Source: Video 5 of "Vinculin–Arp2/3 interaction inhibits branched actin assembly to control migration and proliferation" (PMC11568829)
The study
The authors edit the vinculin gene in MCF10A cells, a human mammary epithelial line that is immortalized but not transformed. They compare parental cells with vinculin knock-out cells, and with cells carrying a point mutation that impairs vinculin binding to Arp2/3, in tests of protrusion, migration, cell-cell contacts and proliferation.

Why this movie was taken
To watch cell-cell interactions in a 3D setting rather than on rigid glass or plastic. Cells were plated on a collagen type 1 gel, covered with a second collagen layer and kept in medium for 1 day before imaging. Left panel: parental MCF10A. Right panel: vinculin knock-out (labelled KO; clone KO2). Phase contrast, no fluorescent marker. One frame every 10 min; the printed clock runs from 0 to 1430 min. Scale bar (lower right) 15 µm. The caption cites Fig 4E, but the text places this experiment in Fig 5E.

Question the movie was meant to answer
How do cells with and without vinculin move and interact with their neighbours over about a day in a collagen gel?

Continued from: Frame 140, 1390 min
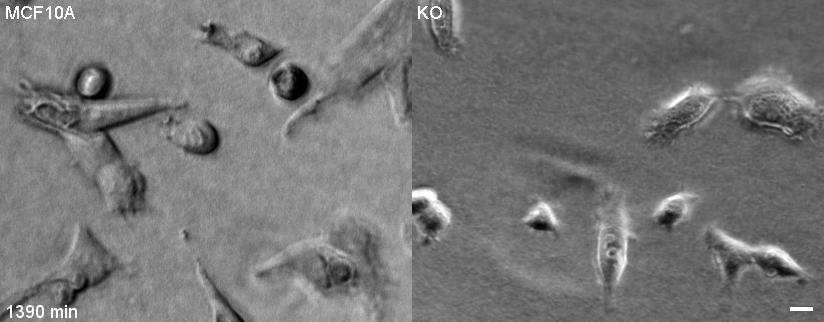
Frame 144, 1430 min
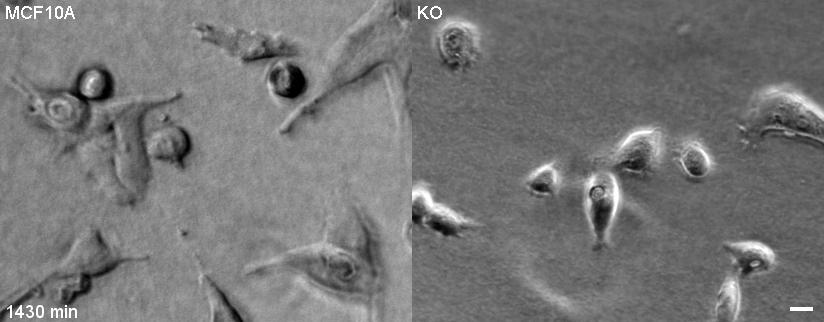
The knock-out cells trade one contact for another as the movie ends. The small upper cell breaks its bridge to the large one by 1400 min, draws out of reach and crawls about 35 µm behind a ragged front to the tip of the elongated cell, touching or nearly so by 1420-1430. That cell retracts its rear, then grows a new tail, and shows a haloed round body about 10 µm across, nucleus or vacuole. The central daughters climb separately, the lower-right pair parts narrowly at about 1420 and nearly touches again, and the left-hand daughters are still in contact 180 min after birth.

In parental cells, the ragged cell reaches the cluster by about 1400-1410 and settles against its flank. The ringed body regains its round outline, so its earlier flattening was elastic or reversible; inner cell or vacuole remains unresolved. The lower-right trio is still together about 470 min after its neighbours closed back on the round member.

Overall, vinculin was dispensable for crawling, dividing and touching. Longer-lived parental groups would fit stronger junctions, but so few cells, at different densities, cannot establish that.

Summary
MCF10A cells in collagen grip fibres through integrins, push membrane forward, contract and can join neighbours through cadherins. Vinculin is known to link both adhesion types to actin, and it also binds Arp2/3 [PMC3526775]. Parental cells began mostly compact, then repeatedly touched and separated. Some kept returning to groups: the lower-right three touched early, stood partly apart at about 320-390 min, re-formed by 450, opened a gap at 920-940 and were together again from about 970 to 1430. An upper-left cluster gathered by 820, opened into spindles by 1080, and drew a tethered body back at 1270-1360. Knock-out cells polarized, crawled up to about 80 µm (820-960 min), and exchanged partners. The first daughters, born by 260 min, parted and touched repeatedly until about 820, then divided themselves at 1170 and 1250; a third cell divided at 1220. Knock-out cells gathered by 820 and scattered by 960. Protrusion and contraction therefore continue without vinculin, while contacts are remodelled in both populations. The broad fronts are probably Arp2/3-driven, since MCF10A lamellipodia need Arp2/3 [PMC4072770], but nothing here reports it.

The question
Partly. Both cell types extend, retract, crawl and meet neighbours. Parental cells more often remain in, or return to, groups that rearrange internally (lower-right trio, 450, 820, 1190 and 1430 min; upper-left cluster, 820 and 1430; lower-left cell and pair from about 890). Knock-out cells mostly make changing pairs or short-lived groups (450 and 820) and are singles and pairs at 1430. This fits weaker cohesion without vinculin, but is not absolute: two knock-out cells lay side by side for about 160 min or more from 690, one sister pair was still touching 180 min after birth, and parental contacts often broke. Another parental field from the same study starts with spread, elongated cells that join into one group, so compact shape is not a fixed parental trait. One field per genotype, few cells, different local density, cells entering and leaving, and no junction or force marker prevent a firm conclusion about adhesion strength or speed.

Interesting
1. A parental cell is bounded by a ring around a clear inner compartment. Compartments are already visible in a round cell at 550-720, before the cluster forms; a ringed body probably derived from it persists to 1430. A neighbour that vanished within its outline at 1160 re-emerged by 1240, so that neighbour did not form the ring. A long-lived vacuole, an earlier cell-in-cell event or overlap remain possible. Confidence is low. Membrane and nuclear labels with confocal z-stacks would distinguish these.

2. A parental tether shortened while its body moved to the cluster at about 1 µm/min (1270-1340). It probably carries contractile load; I am moderately confident. Laser cutting, E-cadherin and myosin imaging, and collagen tracking would test whether a junction, retraction fibre or matrix transmits it. The same cut on the knock-out bridge at 1390 would test vinculin's role.

3. Three knock-out cells divided within about 80 min. Two were sisters from the 260 min division, cycling in about 15 and 16.5 h, so shared lineage explains much of the burst. I saw no resolved parental division here, only a brief sphere in the right-hand group at 1310-1320 that may have been mitotic; in the other parental field a cell rounds and divides within its group. A growth difference therefore cannot be claimed from this movie. Lineage tracking with FUCCI reporters at matched densities, plus vinculin rescue, would test it.

